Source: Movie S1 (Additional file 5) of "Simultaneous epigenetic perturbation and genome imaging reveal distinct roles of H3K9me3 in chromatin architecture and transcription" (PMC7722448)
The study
The authors built a CRISPR system in human U2OS cells that targets dCas9-KRAB to C19Q, a repeat with 836 target sites over about 17 Mb of the q-arm of chromosome 19, to add the histone mark H3K9me3 there. They test what this does to genome organization, chromatin dynamics and transcription.

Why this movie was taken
It is the control (U2OS-EpiGo-Control), with dCas9 lacking KRAB; a companion movie shows cells with dCas9-KRAB. Green: C19Q loci, labelled by dCas9, C19Q guide RNA carrying PP7 sites, and PCP-GFP. Magenta: endogenous HP1α, a heterochromatin protein, tagged with HaloTag (JF549 dye). Live fluorescence imaging at 37 °C, 100 ms per frame for 30 s (clock from 00:00 to 00:30), corrected for possible stage movement. Scale bar 5 µm. The caption mentions a 50 x 50 pixel crop, but this file shows a wider field with a white box of about that size; the box is not explained.

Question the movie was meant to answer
How, and how far, do individual C19Q loci move over 30 s in control cells?

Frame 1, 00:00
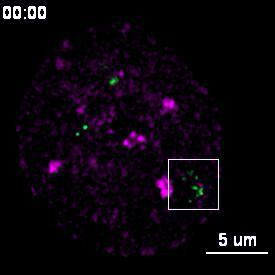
This is one living U2OS nucleus, in which chromatin fibres are constantly jostled by thermal and ATP-dependent forces but held back by their own polymer connections, neighbouring chromatin and nuclear structures. dCas9 binds the C19Q repeats without cutting, and PCP-GFP docks on the PP7 sites of its guide RNA, so stretches of 19q rich in target sites appear as foci. Without KRAB, dCas9 should not recruit the machinery that deposits H3K9me3, the mark HP1α binds. The movie therefore probes baseline motion of these loci, against which any constraint from KRAB can be judged.

At the start, C19Q chromatin lies in three separate places: an elongated focus in the upper nucleus, a pair about 0.8 µm apart on the left, and a looser group of several foci spread over roughly 2 µm near the nuclear edge. These are probably different chromosome 19 copies, since U2OS cells are aneuploid, though rearranged 19q segments or parts outside the focal plane could contribute. HP1α concentrates in a few large heterochromatin bodies, many weak puncta and one strong, compact punctum just beside the upper locus, about 0.85 µm from its centre. The C19Q foci largely avoid the large bodies; the boxed group sits about 2 µm from one, consistent with 19q not having been made into HP1α-rich heterochromatin. One frame cannot show mobility.

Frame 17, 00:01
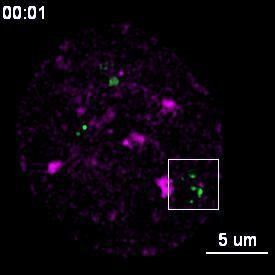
C19Q chromatin is already wobbling locally within about a second, without any locus leaving its neighbourhood. The left pair moves least: its two foci shift by under 0.1 µm each and stay roughly 0.7-0.8 µm apart, as expected for segments held by the chromatin around them. The upper locus changes most in form, spreading from a compact, elongated focus into a broader, patchy one, probably because several 19q segments inside it move apart or into focus.

The group near the nuclear edge also rearranges. Its lowest focus sits about 0.15 µm from where it was, the two upper foci now appear as one, and the outer part of the brightest cluster sharpens while the inner part stays about 0.5 µm away. The left focus brightens and then dims.

Probably the flexible fibre between neighbouring target sites lets them fluctuate relative to each other, though small movements out of the focal plane or noise in such short exposures could also make foci fuse or fade. The large HP1α bodies hold their positions, so the nucleus as a whole is not drifting, and the 19q foci gain no evident HP1α.

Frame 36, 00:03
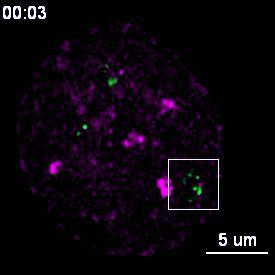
The C19Q loci keep jiggling within confined neighbourhoods, and the merging seen a moment ago has proved reversible. In the group near the nuclear edge, the upper signal resolves again into two foci about 0.6 µm apart, so the earlier single spot was a transient overlap or one focus leaving focus, not lasting compaction. The brightest cluster changes outline but shifts only about 0.1 µm. The lowest focus stays visible through most of the interval, then dims at the end, probably by moving slightly out of focus, since bleaching would not single out one locus.

The left pair makes a small swing: its foci open from about 0.73 to nearly 0.9 µm apart within half a second, close again to about 0.7 µm, and end near 0.75 µm, with each focus moving by under 0.1 µm. The upper locus draws back from its patchy spread into a compact form without moving away. This fits a flexible fibre exploring a small space while its chromatin connections prevent wider travel. The large HP1α bodies hold position, and HP1α does not build up on the 19q foci.

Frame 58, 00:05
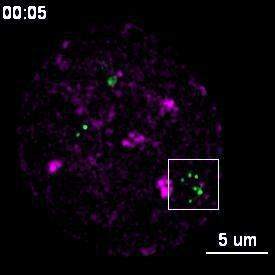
The C19Q chromatin is still fluctuating around fixed average positions, and the left pair now shows a larger stretch-and-recoil motion. Its two foci close to about 0.6 µm apart, open to about 0.9 µm within roughly 0.7 s, then vary between about 0.8 and 0.9 µm. The dimmer focus does most of the moving, about 0.2 µm during the opening, although position error on so dim a focus adds to the apparent swing. Probably the two are segments of one flexible fibre, fluctuating semi-independently between their constraints.

In the group near the nuclear edge, the lowest focus brightens again within 0.1 µm of its old place, supporting a brief move out of focus. The left focus also sharpens, about 0.15 µm outward, while the others shift by about 0.1 µm or less. The HP1α punctum beside the upper locus wobbles but does not spread over it, and no C19Q focus gains lasting HP1α.

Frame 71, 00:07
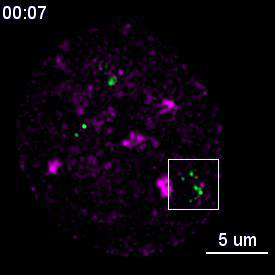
The C19Q chromatin keeps fluctuating without travelling, and the left pair reaches its widest spacing so far. Its foci approach to about 0.75 µm, separate to about 1.0 µm over roughly 0.7 s, then settle near 0.95 µm. The dimmer focus moves outward by about 0.12 µm and the brighter one by less than 0.05 µm in a roughly opposing direction, so this is relative motion, not nuclear drift. It fits two semi-independent segments joined by a slack, flexible fibre, though movement in depth and position error could contribute. Two seconds cannot show whether the wider spacing will last.

In the group near the nuclear edge, the brightest cluster moves the other way: its inner part approaches the outer one by about 0.1 µm, and the two blur into a continuous arc with peaks only about 0.4 to 0.5 µm apart. The right-hand upper focus and the lowest focus dim almost in place, probably by slipping out of focus, since the other loci stay visible. The large HP1α bodies change outline only within flicker and keep their positions, and HP1α still does not accumulate on the C19Q foci.

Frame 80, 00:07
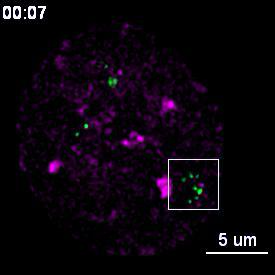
The left pair keeps the wider spacing it reached in the last note: for the rest of this second its two foci stay about 0.9 to 1.0 µm apart, with no recoil. The brighter focus moves about 0.1 µm and the dimmer one less, so the fibre between these segments probably has enough slack for them to sit at this distance for a while. Fluctuating chromatin can linger in one configuration, so this is not evidence of lasting separation.

Near the nuclear edge, the brightest cluster stays drawn in, its two parts only about 0.4 µm apart and often hard to separate. The right-hand upper focus and the lowest focus brighten again within about 0.15 µm of their old places, which supports brief moves out of focus over loss of label. A weak spot between cluster and lowest focus also sharpens and is present throughout, probably another 19q segment. The upper locus becomes two-lobed without moving away, and HP1α remains mostly separate from the C19Q foci.

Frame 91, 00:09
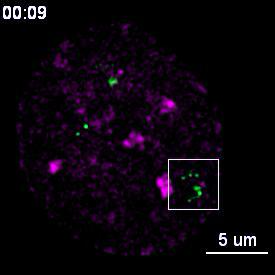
The C19Q chromatin is still fluctuating within its confined neighbourhoods, and the left pair has begun to relax from its widest state. Its foci draw in from about 0.97 to 0.82 µm, then sit near 0.9 µm, with neither shifting more than about 0.1 µm. That supports treating the wide spacing as one configuration the fibre lingered in, not a lasting separation.

Near the nuclear edge, the brightest cluster remains compact, its two parts about 0.4 µm apart and briefly merged into one body, while the line joining them swings toward the nucleus's long axis. Probably two segments of the same territory are sliding past each other close to the resolution limit. The left focus and the two upper foci move by about 0.1 to 0.15 µm. At the end, a faint curved thread links the cluster to the lowest focus, where a weak spot lay before. It is probably sparsely labelled 19q fibre lying in focus, although a continuous thread is seen only briefly. The upper locus loses its two lobes without moving away, and HP1α gains no ground on the foci.

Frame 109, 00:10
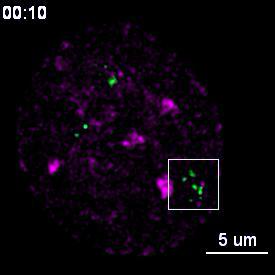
The C19Q chromatin keeps exploring small neighbourhoods, and the left pair stretches again. Its foci sit about 0.85 to 0.9 µm apart for most of the interval, then reach nearly 1.0 µm as the dimmer one moves outward by about 0.1 µm. The relaxation in the last note was thus one swing among several, as expected for linked segments fluctuating around a wide average.

Near the nuclear edge, the brightest cluster stays a continuous arc for most of the interval, then divides into two parts about 0.55 µm apart, ending about four seconds of close approach. The two right-hand upper foci end as one elongated signal, probably overlapping again. The thread to the lowest focus comes and goes, with a weak spot along it in a bit under half of the frames. That suits a sparsely labelled segment crossing the focal plane, but does not show a continuous fibre.

A weak spot about 1.3 µm from the upper locus, flickering there since the recording began, brightens and holds its place. It is probably a sparsely labelled 19q segment, since freely diffusing PCP-GFP would not stay put. The HP1α bodies stay in position.

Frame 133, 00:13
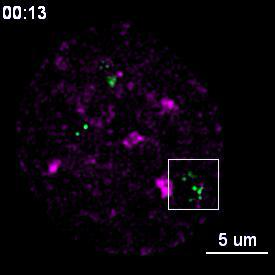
The C19Q chromatin keeps fluctuating about the same average positions, and the left pair swings back from its latest stretch. Its foci stay near 1.0 µm apart at first, draw in to roughly 0.8 µm, then settle near 0.87 µm, mostly because the dimmer focus moves inward by about 0.1 µm. That focus also fades and recovers almost in place, probably through small excursions in depth, which makes the closest spacing uncertain.

Near the nuclear edge, the two parts of the brightest cluster stay about 0.55 µm apart and end near 0.46 µm, while the outer part stretches into a bar, probably two or more segments lying in a row. A weak focus just below it brightens, while the upper signal dims and shifts about 0.1 µm.

The upper locus broadens without travelling. The weak signal about 1.3 µm from it flickers between one spot and several specks but stays in place well above background, supporting a sparsely labelled 19q segment. HP1α bodies hold position, and the C19Q foci gain no clear HP1α.

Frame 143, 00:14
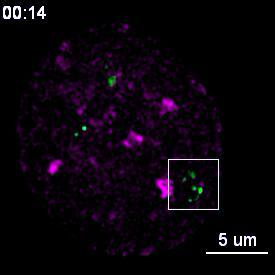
The C19Q chromatin remains confined, but the left pair now shows a different kind of motion: its two foci shift together. They stay 0.76 to 0.9 µm apart, and in the last half second the brighter focus moves about 0.15 µm and the dimmer one a little under 0.1 µm in broadly the same direction. The large HP1α bodies do not follow, so this is not nuclear drift. Probably the chromatin around both segments moved partly as a unit, adding shared motion to the relative stretching seen before, though one late step cannot show whether it lasts.

Near the nuclear edge, the two parts of the brightest cluster stay about 0.45 to 0.5 µm apart, while the upper signal brightens and the left focus dims almost in place. The weak focus below the cluster fades, leaving a faint curve toward the lowest focus. A similar thread appeared there before, which slightly favours sparsely labelled 19q fibre.

The upper locus alternates between compact and broader outlines without travelling. The strong HP1α punctum beside it dims by about a third at the end, in place, and the C19Q foci gain no clear HP1α.

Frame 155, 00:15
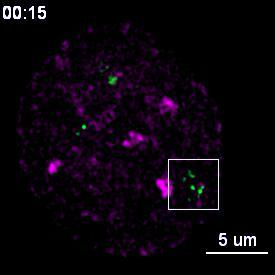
The C19Q chromatin stays confined, and the brightest cluster near the nuclear edge reaches its widest spacing so far. Its two parts go from about 0.5 to nearly 0.7 µm apart, each shifting about 0.1 µm. Midway, the part nearer the edge stretches into a short chain as the weak focus below it brightens, probably because several 19q segments along a flexible fibre briefly lie in focus together. Earlier splits reversed, so this need not last.

The left pair draws in slightly, from about 0.8 to 0.75 µm, and much of its shared step reverses, so that step was a fluctuation, not travel. The dimmer focus dims and recovers in place, again suggesting movement in depth. The lowest and left foci of the edge group dim without leaving their places.

Faint specks persist about 1.2 µm from the upper locus, as expected for a sparsely labelled 19q segment. The HP1α punctum beside this locus flickers at reduced strength about 0.7 µm from its centre, slightly nearer than at the start, without spreading over it. HP1α beside the cluster also stays adjacent.

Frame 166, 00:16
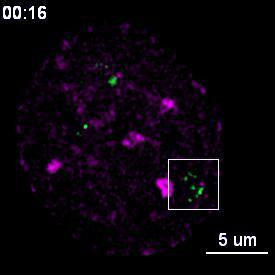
The C19Q chromatin remains confined, and the left pair opens again, from about 0.75 to 0.85 µm. This time the brighter focus does the moving, drifting outward by about 0.15 µm, mostly late in the interval, while the dimmer one stays put. Earlier stretches came mainly from the dimmer focus, so probably neither segment is a fixed anchor and both fluctuate on a shared flexible fibre.

Near the nuclear edge, the brightest cluster relaxes only slightly from its widest spacing, its two parts still more than 0.6 µm apart, and its outer part extends as a short chain toward the lowest focus. The left and lowest foci brighten within 0.15 µm of their old places, again favouring brief moves in depth over loss of label. The upper signal separates into two weaker foci.

The upper locus changes outline in place. HP1α touches its edge without spreading over it, and at this resolution such contact does not show binding.

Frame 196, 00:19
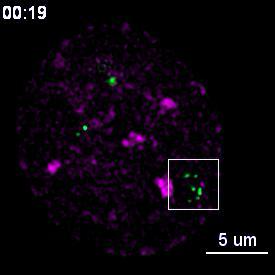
The C19Q chromatin still fluctuates without travelling, while its HP1α neighbour fades. The strong punctum beside the upper locus loses most of its signal within about a second and leaves only a faint patch in the same place for the rest of the interval. HP1α either dispersed there or, perhaps more likely given the patch left behind, the punctum moved out of focus. The locus itself stays put and keeps its brightness, so the two are not moving as one body.

In the edge group, the brightest cluster draws in again, its main parts going from about 0.65 to 0.55-0.6 µm apart, while the chain from its outer part resolves into a compact focus and a weaker one about 0.5 µm below. The left focus shifts roughly 0.25 µm toward the upper signal and now appears as one elongated spot, so overlap with a neighbour may exaggerate that step. The lowest focus dims in place.

The left pair varies between about 0.75 and 0.9 µm, ending near the narrow side. Both foci return close to earlier positions, supporting fluctuation of linked segments within a local constraint.

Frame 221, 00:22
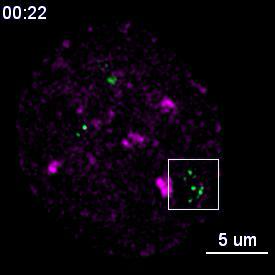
The C19Q chromatin stays confined, and the edge group shows that the left focus's large step was mostly an overlap effect. The elongated spot it had become resolves into two foci about 0.6 µm apart, one on each side of the spot's former centre, so two segments had probably lain too close to separate. The right-hand upper focus dims, while the lowest focus brightens within 0.1 µm of its old place, again suggesting movement in depth.

The brightest cluster opens again, from just under 0.6 to about 0.65-0.7 µm between its main parts. Midway its outer part resolves into two foci, then ends as a short, bent chain. Probably several linked segments are changing their arrangement without leaving their shared territory.

The left pair is quieter, varying between about 0.7 and 0.85 µm and ending near its starting positions. The upper locus dims slightly near the end but stays compact and in place. Its HP1α neighbour remains only a faint patch, while the HP1α punctum beside the cluster flickers without moving onto the foci.

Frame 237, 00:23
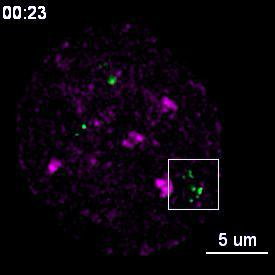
The C19Q chromatin keeps fluctuating within its confined neighbourhoods, and the edge group's brightest cluster draws in again. Its main parts go from about 0.65 to just over 0.5 µm apart, and the bent chain at its outer part resolves into a compact focus with a weaker one nearly 0.5 µm below. This nearly repeats an arrangement seen a few seconds ago, as expected if linked segments keep revisiting similar configurations. The upper signal stretches toward its dim neighbour, probably by overlap, while the left and lowest foci shift by only about 0.1 µm.

The left pair stays between about 0.73 and 0.83 µm, opening to nearly 0.9 µm only at the end, when the dimmer focus is faintest and hardest to place.

The HP1α punctum beside the upper locus starts to reappear after about five faint seconds, flickering about 0.8 µm from the locus centre, close to where it lay before. A return to the same place favours movement in depth over dispersal, and HP1α does not spread over the locus.

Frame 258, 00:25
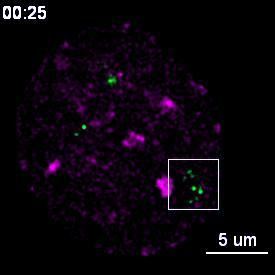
The C19Q chromatin remains confined, and the left pair now fluctuates over a narrow range. Its foci draw in from nearly 0.9 to just under 0.8 µm apart, then return to about 0.87 µm. The dimmer focus makes most of this motion while the brighter one holds almost still, so each segment probably responds mainly to its own local surroundings.

Near the nuclear edge, the brightest cluster's outer part twice merges into a chain with the weak focus below it, then becomes compact again. Its main parts end slightly wider, near 0.6 µm. The upper signal separates into two foci about 0.4 µm apart, while the lowest focus dims almost in place.

The upper locus turns more irregular without travelling. The HP1α punctum beside it regains most of its earlier brightness, apart from a brief dip, and sits about 0.85 µm from the locus centre, within about 0.1 µm of where it lay at the start. Its long fade was therefore probably an excursion in depth, and it behaves as a stable neighbour that does not spread over the locus.

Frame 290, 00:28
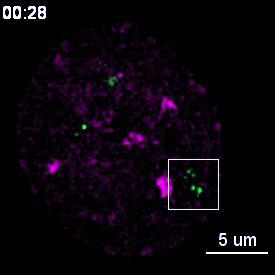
The C19Q chromatin is still confined as the recording nears its end: after almost 30 s of jiggling, every locus that can still be seen remains in the neighbourhood where it began. The left pair completes two small swings, each opening to about 0.9 µm or slightly more and closing to about 0.75 µm, and ends near 0.86 µm. The dimmer focus does most of the moving, probably because its local surroundings hold it more loosely, although its faintness exaggerates the difference.

Near the nuclear edge, the brightest cluster's two parts stay about 0.5 to 0.65 µm apart and shift together by roughly 0.1 µm, while the weak focus below merges into a short tail on the outer part. The lowest focus fades out at the end, probably by moving in depth as before.

The upper locus begins to dim and become patchier in place in the last few tenths of a second. Specks persist about 1.35 µm from it, again favouring a sparsely labelled 19q segment. Its HP1α neighbour stays beside it without spreading.

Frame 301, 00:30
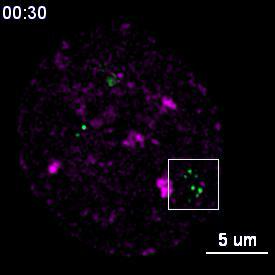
The C19Q chromatin ends the recording still confined, but the upper locus changes visibly: its signal falls by about a third to nearly a half within roughly a second and spreads into weak patches at the same place. The other bright foci and its HP1α neighbour stay bright, so bleaching or a general loss of focus is unlikely; probably much of this locus moved in depth or loosened.

The left pair holds near 0.85 µm apart with a brief dip, then finishes near 0.8 µm, about where it started 30 s ago. Near the nuclear edge, the two upper foci alternate between one elongated signal and separate spots, ending almost 0.7 µm apart as the right-hand one dims. The brightest cluster opens from about 0.55 to 0.6 µm, and its tail resolves again into a weak separate focus. The lowest focus returns faintly near its old place, supporting movement in depth over loss of label.

HP1α flickers beside the cluster and persists beside the upper locus without accumulating on either. In this control nucleus, then, foci wander by roughly 0.1 to 0.25 µm; the pair returns, while some edge foci end 0.15 to 0.2 µm away. These are motions in the focal plane only, and one nucleus cannot show how KRAB would change them.

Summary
In this living U2OS nucleus, C19Q chromatin behaves as flexible fibre that is constantly jostled but held locally by its connections and surroundings. dCas9 without KRAB and PCP-GFP mark 19q in three places: a compact upper locus, a pair, and an edge group of several foci, probably different chromosome 19 copies or segments. A weak, persistent spot near the upper locus is probably a sparsely labelled segment.

Foci fluctuate within about a second. The pair stretches from about 0.8 µm at 00:00 to about 1.0 µm around 00:07-00:11, shifts together near 00:14, and ends near 0.8 µm at 00:30. The two main parts of the edge group's brightest cluster draw in to about 0.4 µm and fuse into an arc around 00:06-00:10, then open to about 0.7 µm near 00:15-00:16 and 00:20-00:22. Several foci fade and return in place, probably by moving in depth, and the upper locus dims and turns patchy in the last second.

The large HP1α bodies hold position to within about 0.05 µm, so nuclear drift does not explain the relative motions. A strong HP1α punctum lies 0.7-0.9 µm from the upper locus, fades at about 00:17 and returns to the same place from about 00:22. HP1α does not visibly accumulate on C19Q, as expected without KRAB.

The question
The movie answers this largely for one nucleus. C19Q loci move by confined jiggling, and none leaves its neighbourhood in 30 s. Individual foci stray by about 0.07 to 0.15 µm (root mean square) from their average positions, with excursions to about 0.25 µm. The pair's mean squared displacement levels off near 0.01 µm² after about 5 s, and its foci end about 0.1 µm from their starts. Some edge foci are less bounded: their displacement is still rising after 10-20 s, and they end 0.15-0.2 µm away. Other work in U2OS cells also found confined, subdiffusive motion of chromosome 19 loci (PMC10022681).

These are in-plane motions of a few foci. Dimness, overlap and depth excursions limit them, and diffusion values need many nuclei. In the companion KRAB movie, one nucleus shows two compact foci. The brighter strays less (about 0.04 µm) and the dimmer about as much as here (about 0.09 µm), so two nuclei do not settle the effect of KRAB.

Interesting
1. The 19q territories differ in form: the upper locus is one patch, while the edge group spreads over about 2 µm. Chromosome copies may fold differently, or be rearranged or cut by the focal plane. The difference is clear here; its cause is uncertain. Chromosome 19 paint with 3D imaging of many nuclei would test this.

2. The pair's foci, only about 0.8 µm apart, show no detectable correlation in their steps over the whole movie; sharing about half of their motion should have been noticeable. A shared step near 00:14, which largely reversed, is the exception. The segments therefore probably respond mainly to separate local surroundings, although chromatin motion correlated over several micrometres has been reported (PMC9225503). Confidence is moderate for independence, low for the single step. Two-locus 3D tracking, against fixed cells for position error and with ATP depletion, would test correlation and active forces.

3. HP1α puncta lie beside the upper locus and the edge cluster without spreading over them. They could be neighbouring heterochromatin that limits motion, or chance proximity. The adjacency is fairly secure, its role a guess: the upper locus did not obviously move more while its neighbour was faint. Compare distances with randomized positions, map H3K9me3, and measure locus motion after acute HP1α depletion.

